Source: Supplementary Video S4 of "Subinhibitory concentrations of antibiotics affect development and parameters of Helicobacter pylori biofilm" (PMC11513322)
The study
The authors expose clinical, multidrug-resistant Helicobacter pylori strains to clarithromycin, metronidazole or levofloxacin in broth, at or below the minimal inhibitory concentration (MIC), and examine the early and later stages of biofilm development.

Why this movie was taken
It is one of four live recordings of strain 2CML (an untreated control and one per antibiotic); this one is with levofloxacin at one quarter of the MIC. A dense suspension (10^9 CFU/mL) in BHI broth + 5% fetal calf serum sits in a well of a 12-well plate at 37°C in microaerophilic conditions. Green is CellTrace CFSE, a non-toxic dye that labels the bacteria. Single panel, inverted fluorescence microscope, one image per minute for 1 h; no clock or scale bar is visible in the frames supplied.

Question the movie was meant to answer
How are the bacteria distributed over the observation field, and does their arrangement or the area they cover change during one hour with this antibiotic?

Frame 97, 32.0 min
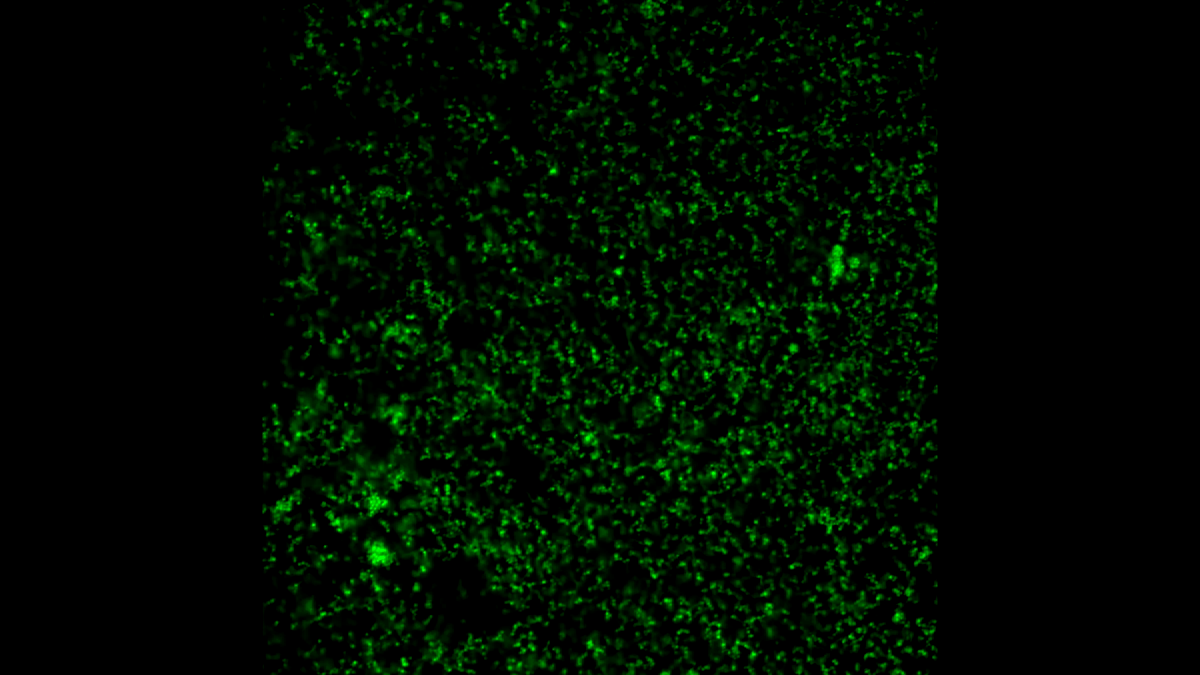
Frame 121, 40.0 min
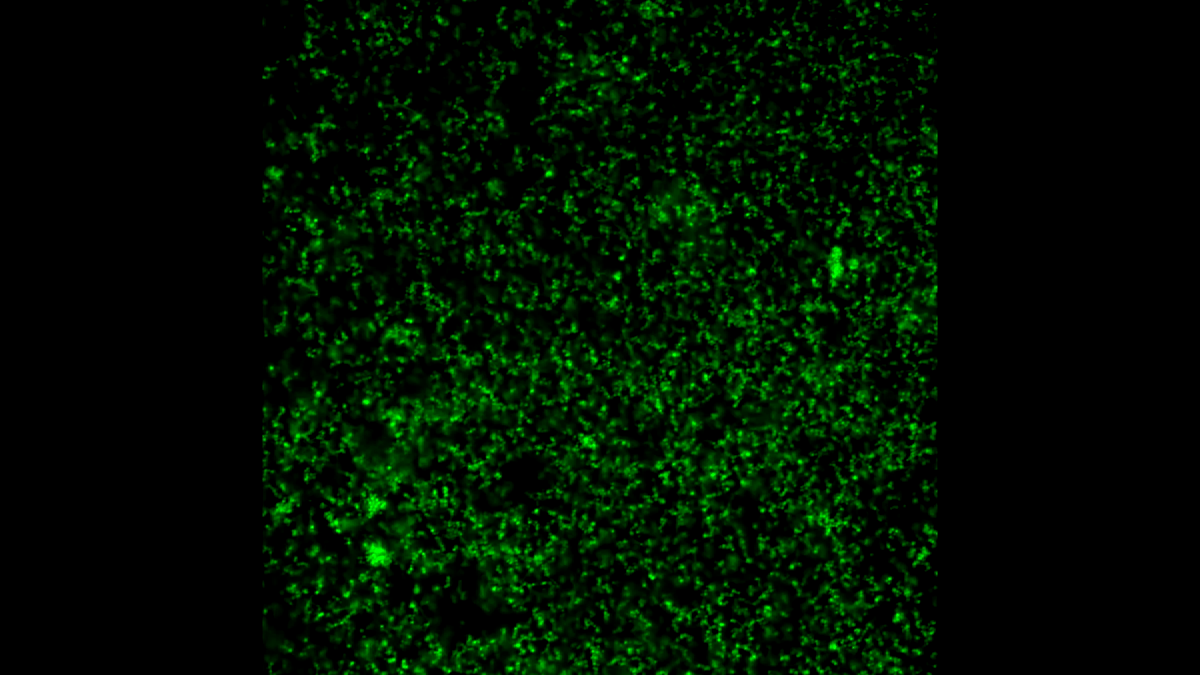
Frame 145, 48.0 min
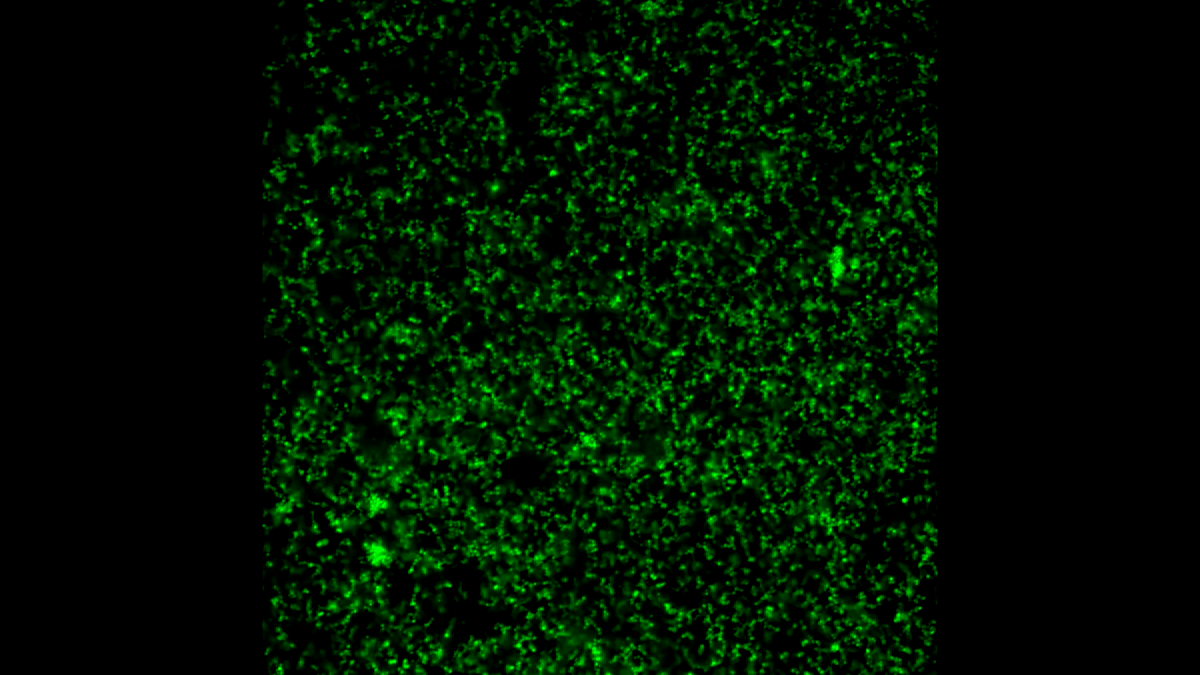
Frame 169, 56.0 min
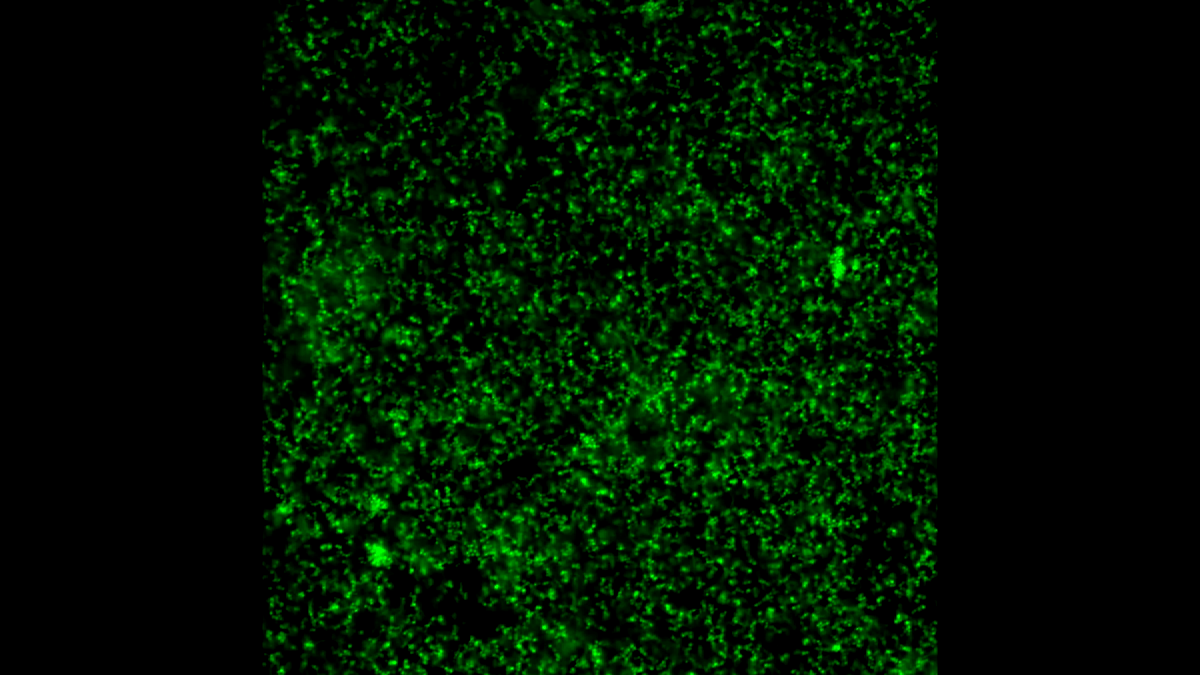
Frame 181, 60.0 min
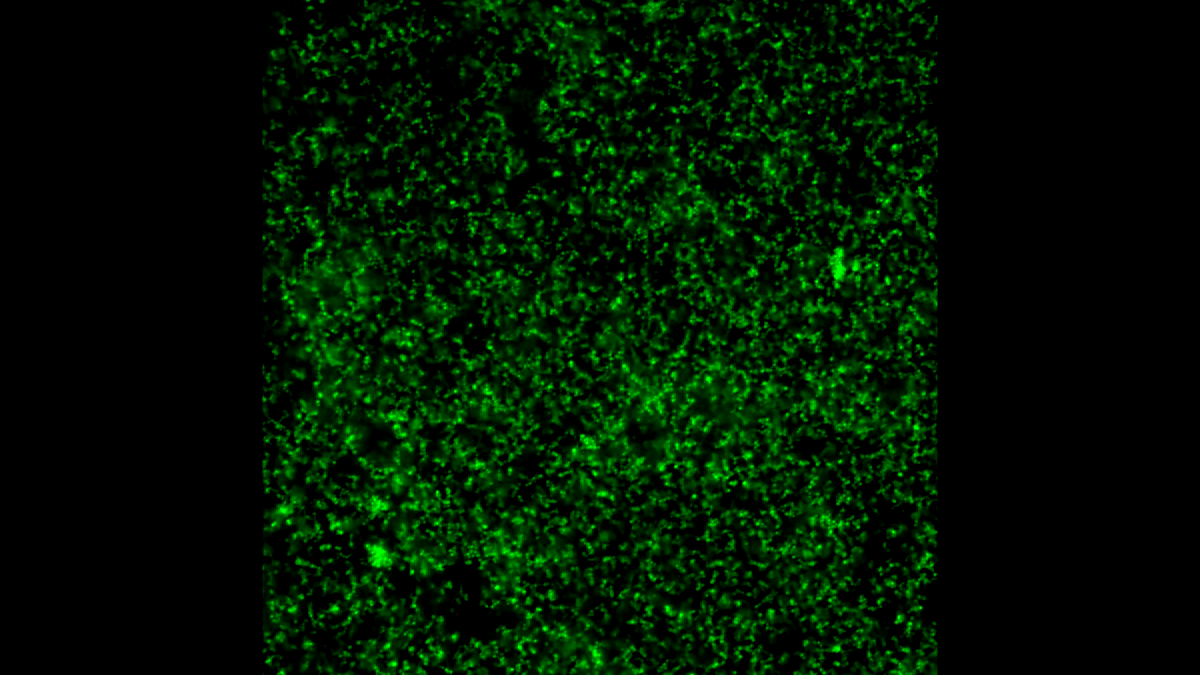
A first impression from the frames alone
The broadest flocs land last, the reverse of simple size sorting. Seen: broad hazy groups appear within about a minute at 39 and 53 min, and others build at 49 to 51 and 58 to 60 min, after most small units have landed. The 53 min floc then widens into a lacy patch. Established: for equal density and starting height, larger groups sink faster, so a passive, already clumped suspension should deliver the largest first. Inference: the late flocs may have formed in suspension during the hour, be very loose, start higher, or be detached from the wall or surface film. Ongoing aggregation in suspension that seeds the layer in preformed pieces is the interesting case. In other work surface proteins drive aggregation, as the summary notes.

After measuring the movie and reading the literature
Broad loose bacterial clumps often land late
In four recordings of one settling stomach-bacterium strain, 14 of 23 broad clump arrivals came in the last quarter-hour, 3 of 5 in the single drug-free recording, but in every recording a still broader patch was already on the floor in the first image, and where the late clumps formed was never filmed.

The late flocs are real, but 'the broadest land last' is not. In all four movies the largest patch in the first image is broader than anything that lands later (main: 10,292 against 8,519 px), though such patches may be merged deposits. What survives is narrower: of 23 arrivals above 2,000 px during filming, 14 come after 45 min and one at 15-30 min. By movie the late share is 2 of 4 with levofloxacin (main), 3 of 5 in the control, 2 of 4 with clarithromycin and 7 of 10 with metronidazole. The pooled test gives p = 0.001, but metronidazole supplies half of the late events, the control and clarithromycin alone are not significant (5 of 9, hand calculation), and the control's broadest arrival was at 25 min.

The named events hold up unevenly. At 53 min a hazy patch of about 7,500 px, roughly 70 µm across, appears within a minute. The one right of centre builds over 48-52 min. The 39-min event largely fades; the 58-min one is weak. Shuffled increments never exceeded 1,115 px, and the 53-min floc pasted into earlier minutes was always found (10 of 10). Its later widening fits added neighbours, not proven spreading.

At these four sites haze covers an older pattern that persists, while frame-1 patches are mostly lacy. Resting above focus on other bacteria explains part of the broad, hazy look: early events on bare floor are less hazy, and haze over an existing layer also occurs early in the denser control.

The cause is untested, because the liquid above the floor was never imaged. Rough estimates suggest a collision half-time of about 2 min, and that a 70 µm floc of ordinary looseness would clear the well in about 10-36 min, so clumping during the hour is the best reading (about 50%). A very loose floc could take over two hours, so flocs present from loading remain possible, as does shedding from the wall or surface film. Levofloxacin is not required, but main's largest late flocs exceed any in the control, so an effect on size is open.

The authors chose this density to drive autoaggregation and report coverage and final sizes, not arrival order. Figures 3, 4 and S5 were viewed; Figures 5, 6 and the S6 image were not, as the calls ran out. The same group filmed this strain before, and aggregation followed by settling is textbook. This is a modest new instance; its practical point is that subtracting time zero hides broad patches already present.

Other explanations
1. Flocs already present at loading, very loose or starting high, arriving late (about 22%). For: broad patches and a landing floc in frame 1, after a 10-min dye step; in a well-mixed well each size class lands at a steady rate until exhausted, so 'largest first' is not strictly expected (inference). Against: counts rise late; needs a fractal dimension of about 1.4-1.6. Not directly tested.

2. Optical: late flocs look broad and hazy because they rest on bacteria, above focus (about 13% as sole cause; likely contributor). For: haze fraction 0.11-0.63 at 5-9 min, 0.54-0.92 after 45 min; haze over a persisting pattern also occurs early where a layer exists (control at 2 and 25 min: haze 0.53 and 0.76, r = 0.72 and 0.86); the 6-min floc in main contracts from 2,137 to about 1,200 px; sharpness falls over the hour. Against: the 53-min step adds 244-255k grey units; pasted copies measure equally broad early, though that does not simulate defocus.

3. Shedding from wall, meniscus or film, or sideways transport (about 10%). Untested. Against: many positions in four wells; the underlying pattern stays in place at the four main sites.

4. Focus drift, gain or splice (about 5%). Against: local events, reference peaks not rising. Not fully excluded: sharpness trend, late registration not printed.

5. Levofloxacin. Not required: the one control field has 3 of 5 broad arrivals late. But main's two largest late flocs (8,519, 7,297 px) exceed any control arrival (3,149 px), and Figure 3H has a larger >1% class with levofloxacin, so an effect on size is neither shown nor excluded (one field each).

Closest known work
Nearest: PMC8990135 (opened). Same group, same strain 2CML, 1-min images for 1 h, coverage 22%, multilayer 1-h aggregates by SEM. Differs: 1e8 CFU/mL in microfluidic-plate wells; no arrival order in the passages read; its supplementary videos were not seen.

PMC6605025 (opened): review stating that cells may aggregate in solution and then settle to start a biofilm, and that flocs must form before they sink. Same mechanism.

PMC4807362 (opened): preformed P. aeruginosa aggregates landing among single cells shape later biofilm. Different organism, flow and timescale.

PMC10382557 (opened): P. aeruginosa aggregates arise de novo in suspension by collisions and clonal growth. No landing sequence in the passages read.

Abstracts only: PMC9966259, PMC8388712.

Left as new: only the minute-scale arrival record in one H. pylori strain, four fields, with broad arrivals weighted to the last quarter-hour (14 of 23).

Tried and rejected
Event list at a 500-px cut mixed in small arrivals and its output was truncated before main; replaced by a 900-px cut with shuffle null and injection control. Rejected: gain increase as cause; random clustering of small units; 'largest last' as a rule (frame-1 patches broader in 4 of 4); a requirement for levofloxacin (control 3 of 5 late). Not established: spreading of the 53-min floc; significance in control plus clarithromycin alone (5 of 9). Could not be run: height series, filtered start, replicate wells, simulated defocus. Literature: 7 searches of open titles and abstracts found no floor-level record of floc arrival order in H. pylori.

